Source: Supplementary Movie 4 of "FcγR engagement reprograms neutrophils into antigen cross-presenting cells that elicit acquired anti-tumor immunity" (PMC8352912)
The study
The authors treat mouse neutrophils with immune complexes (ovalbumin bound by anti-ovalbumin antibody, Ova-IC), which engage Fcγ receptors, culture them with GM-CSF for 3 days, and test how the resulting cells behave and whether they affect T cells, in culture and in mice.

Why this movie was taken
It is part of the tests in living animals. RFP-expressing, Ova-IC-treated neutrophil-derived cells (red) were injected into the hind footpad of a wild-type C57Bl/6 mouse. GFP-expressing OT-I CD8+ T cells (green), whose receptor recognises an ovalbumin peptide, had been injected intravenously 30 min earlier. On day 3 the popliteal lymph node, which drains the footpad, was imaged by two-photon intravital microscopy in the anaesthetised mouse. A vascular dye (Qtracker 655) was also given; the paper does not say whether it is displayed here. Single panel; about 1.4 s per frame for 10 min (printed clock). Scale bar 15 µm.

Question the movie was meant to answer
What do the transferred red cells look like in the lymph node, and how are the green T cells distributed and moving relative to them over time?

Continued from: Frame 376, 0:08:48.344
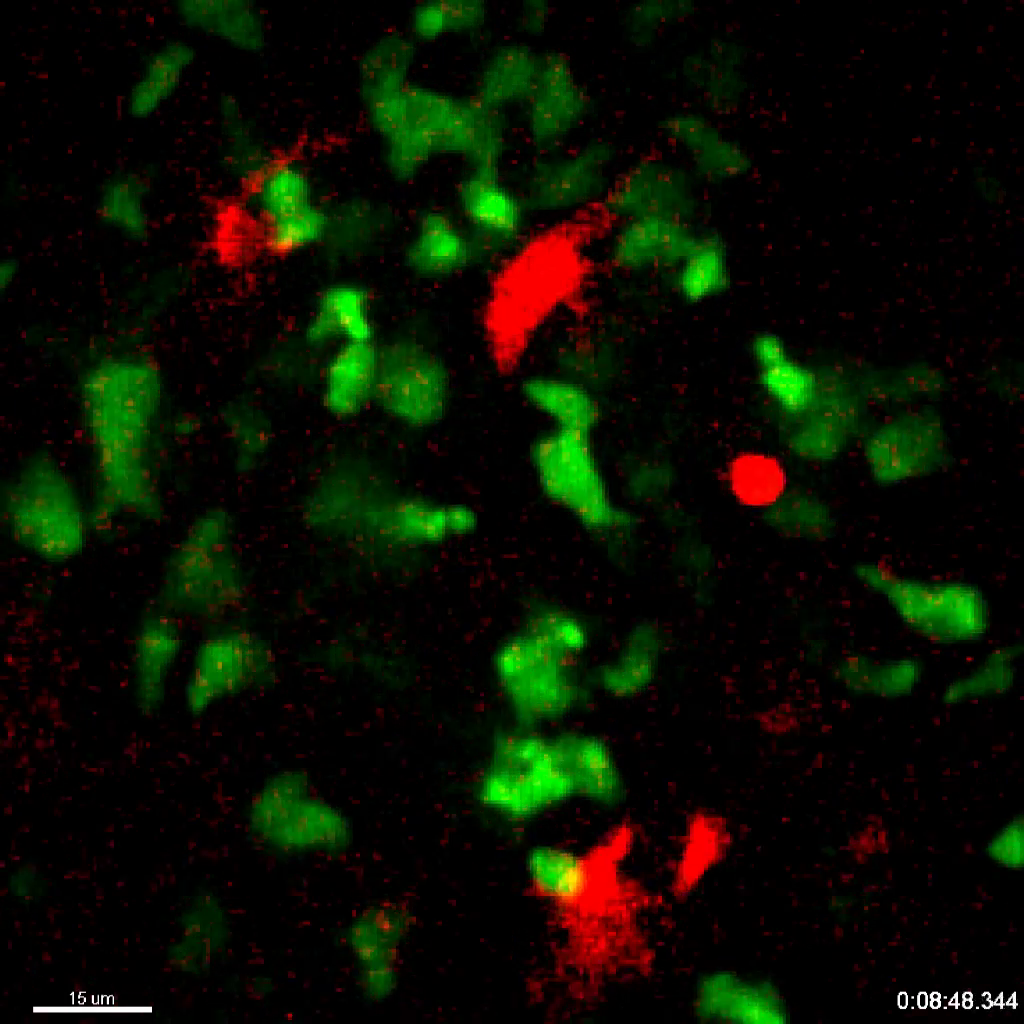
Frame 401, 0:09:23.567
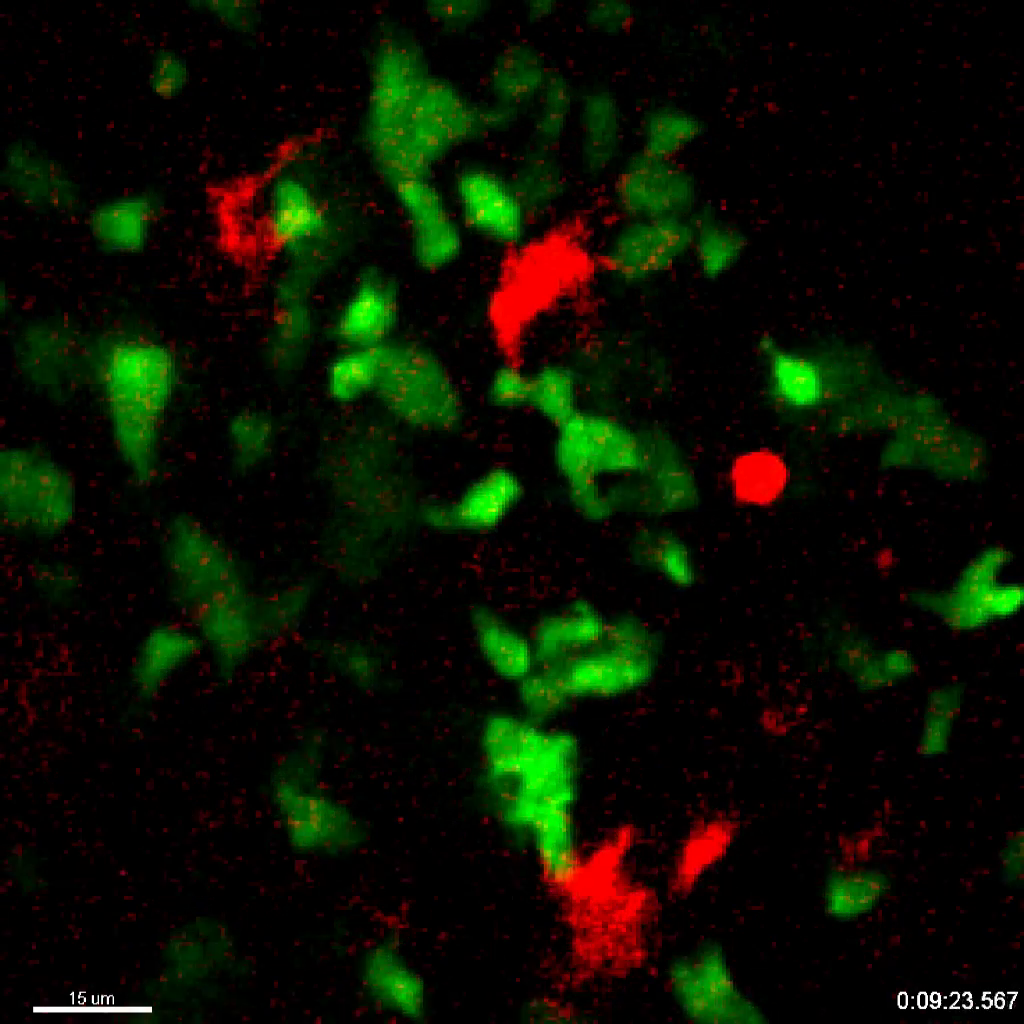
The T cells above the lower RFP+ cell bridge the gap to it again. A lobe joins the small rounded T-cell body at the RFP+ edge within about 20 seconds, and the two signals become one tapered process ending on the RFP+ surface. A second T cell may be reaching the site, or the rounded body may be pulling back into the group; either way, T-cell signal has held this edge for about two minutes.

The formerly C-shaped T cell sends a narrow process toward the branched RFP+ cell, whose lower tip thins and extends to nearly meet it. Both cells seem to be probing, and firm contact is not resolved.

Nearby, a T cell's small bright knob swells as its rear shrinks to a tail, probably as it squeezes through a gap or rises into the imaged depth. The T cell that crossed the round RFP+ body forks its front and slows to about 10 µm/min, while the dim T cell there disappears. At the third RFP+ cell, whose body is now dense among its arms, the same T cell stays pressed in overlap: more than three minutes, the longest single-cell contact followed here.

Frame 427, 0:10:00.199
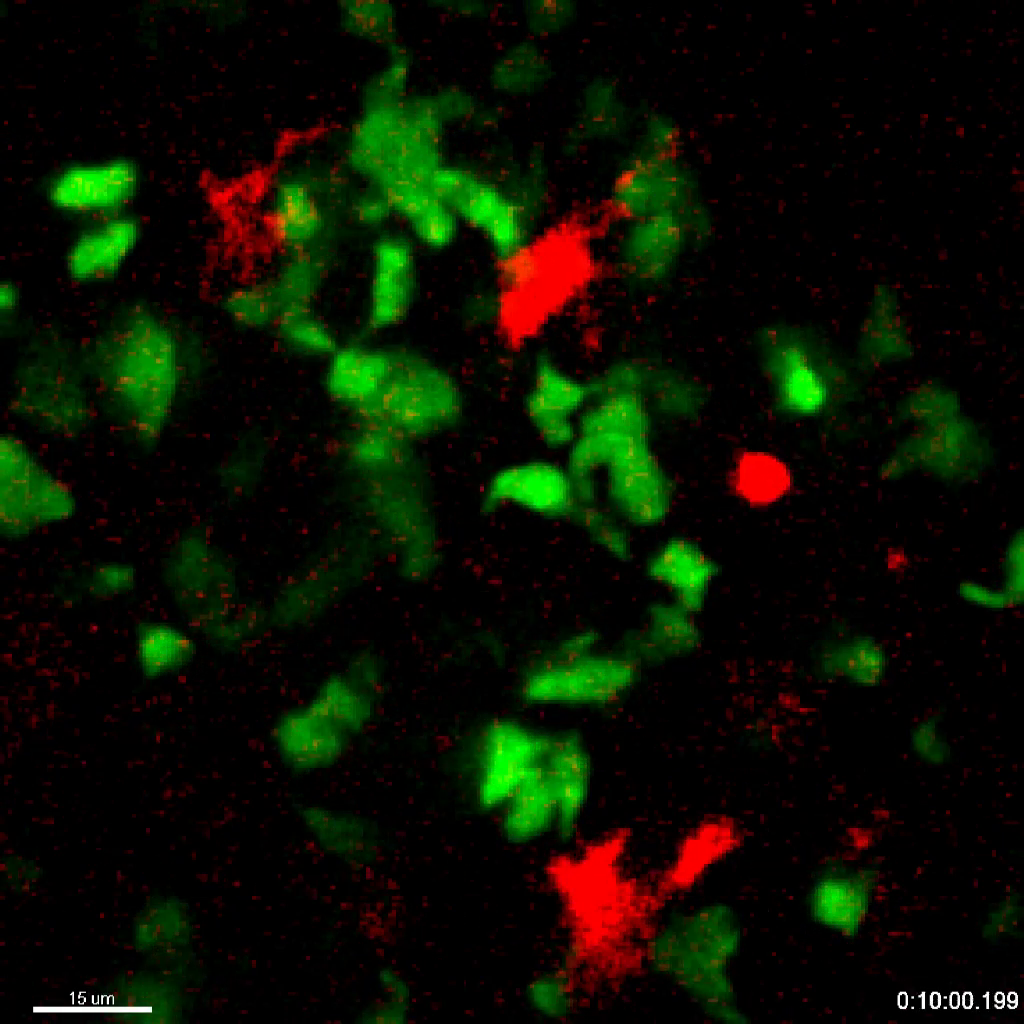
The T cells end the movie as they behaved throughout, making and breaking contacts around anchored, dendritic RFP+ cells. At the lower RFP+ cell, the tapered T-cell process thins to a thread over about 25 seconds and a gap opens only in the last few seconds, favouring retraction, though the imaged depth also jerks then. On that cell's other side, a dim T cell comes to adjoin its lower margin, so its contacts are changing rather than ending. The branched cell's lower tip and the nearby T cell's process almost touch for about 20 seconds, then both shorten, so this was brief probing. On its upper flank, a bright T cell stretches onto the surface and overlap appears in the last seconds, renewing contact there. The T cell at the third RFP+ cell is still in place.

Away from the RFP+ cells, a tailed T cell advances about 6 µm (10 µm/min) to the central group. Near the third RFP+ cell, one T cell gives way to two bright bodies within about 25 seconds. Division is possible at day 3, but their speed and added signal favour a neighbour rising into the imaged depth.

Over ten minutes, repeated contacts fit presentation, but without an antigen-free control they do not prove recognition.

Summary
In this day-3 popliteal node, dendritic-like RFP+ cells act as nearly fixed, arm-bearing stations among crawling OT-I cells. The main branched cell keeps its body in place for 10 minutes while its arms change, partly by remodelling and partly as the imaged depth shifts. The lower RFP+ cell also stays put, with one lobe-like arm. A third RFP+ cell first shows only strands; its body comes into view near 8:13. Tracked T cells typically move at 10-12 µm/min, reaching about 17 µm/min, while others pause, round up and repolarise.

T-cell signal adjoins the branched cell for most of the movie: on its lower flank from 0:00 to about 5:30, on its upper flank from about 3:00 to 8:00, and at its lower tip until 8:13. It then mostly lapses and renews near 10:00. The lower cell has a flank contact for the first three minutes, another from about 4:00 to 5:40, and one at its upper edge from about 7:20 to 9:45. At the third RFP+ cell, one T cell stays between the arms from at least 6:08 to the end. A round, armless RFP+ body is crossed by a T cell between about 6:08 and 8:48.

RFP+ cells probably arrived from the footpad and may present ovalbumin peptide; the movie shows neither step.

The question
Partly answered. Three RFP+ cells are large, irregular or branched (0:00, 5:00, 8:13, 10:00) and one is a compact round body, so most, but not all, have dendritic-like form. OT-I cells are plentiful: they cover about 13% of this field, against about 1% in the companion movie of an area without RFP+ cells, where the few T cells do not group. That difference links T cells with RFP-rich areas, but the two areas could also differ in tissue zone.

Within this field the link is weaker. T cells cover about 25% of the area within 20 µm of the branched cell and about 10% beyond 30 µm, yet the lower cell shows no such excess. The branched cell's outline placed at random elsewhere in the field often meets as much T-cell signal. Contacts last from seconds to nearly four minutes while other T cells keep crawling.

One view with shifting depth (notably near 1:45, 5:40 and 8:12) cannot reliably separate contact from overlap, or follow identity in crowds. Without antigen-free or non-OT-I controls, the movie cannot show that contacts are antigen-driven or change T-cell activation.

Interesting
1. T cells turn over along the branched cell, the contact zone shifting from lower to upper flank, while at the third RFP+ cell one T cell stays for minutes. The RFP+ cells could differ in displayed peptide or adhesion, or the T cells could be at different stages; in other work T cells arrest on dendritic cells and later regain motility before dividing (PMC6743022). Confidence: moderate for the difference, low for cause. Test: volumetric tracking with MHC class I-deficient RFP+ cells and non-OT-I T cells.

2. T cells also group and touch away from visible RFP+ cells, including at 10:00. They could be adhering to one another, as activated CD8+ cells do through LFA-1 and ICAM-1 in tumours (PMC6143661), or sharing an unlabelled endogenous dendritic cell. Confidence: high for grouping in projection, low for mechanism. Test: label endogenous dendritic cells and block LFA-1.

3. The round RFP+ body stays intact and armless for 10 minutes, with no visible uptake, although T cells adjoin it for much of that time. It may be an unconverted, resting or dying cell. Confidence: high for persistence, low for identity. Test: image with annexin V and neutrophil and dendritic-cell markers.

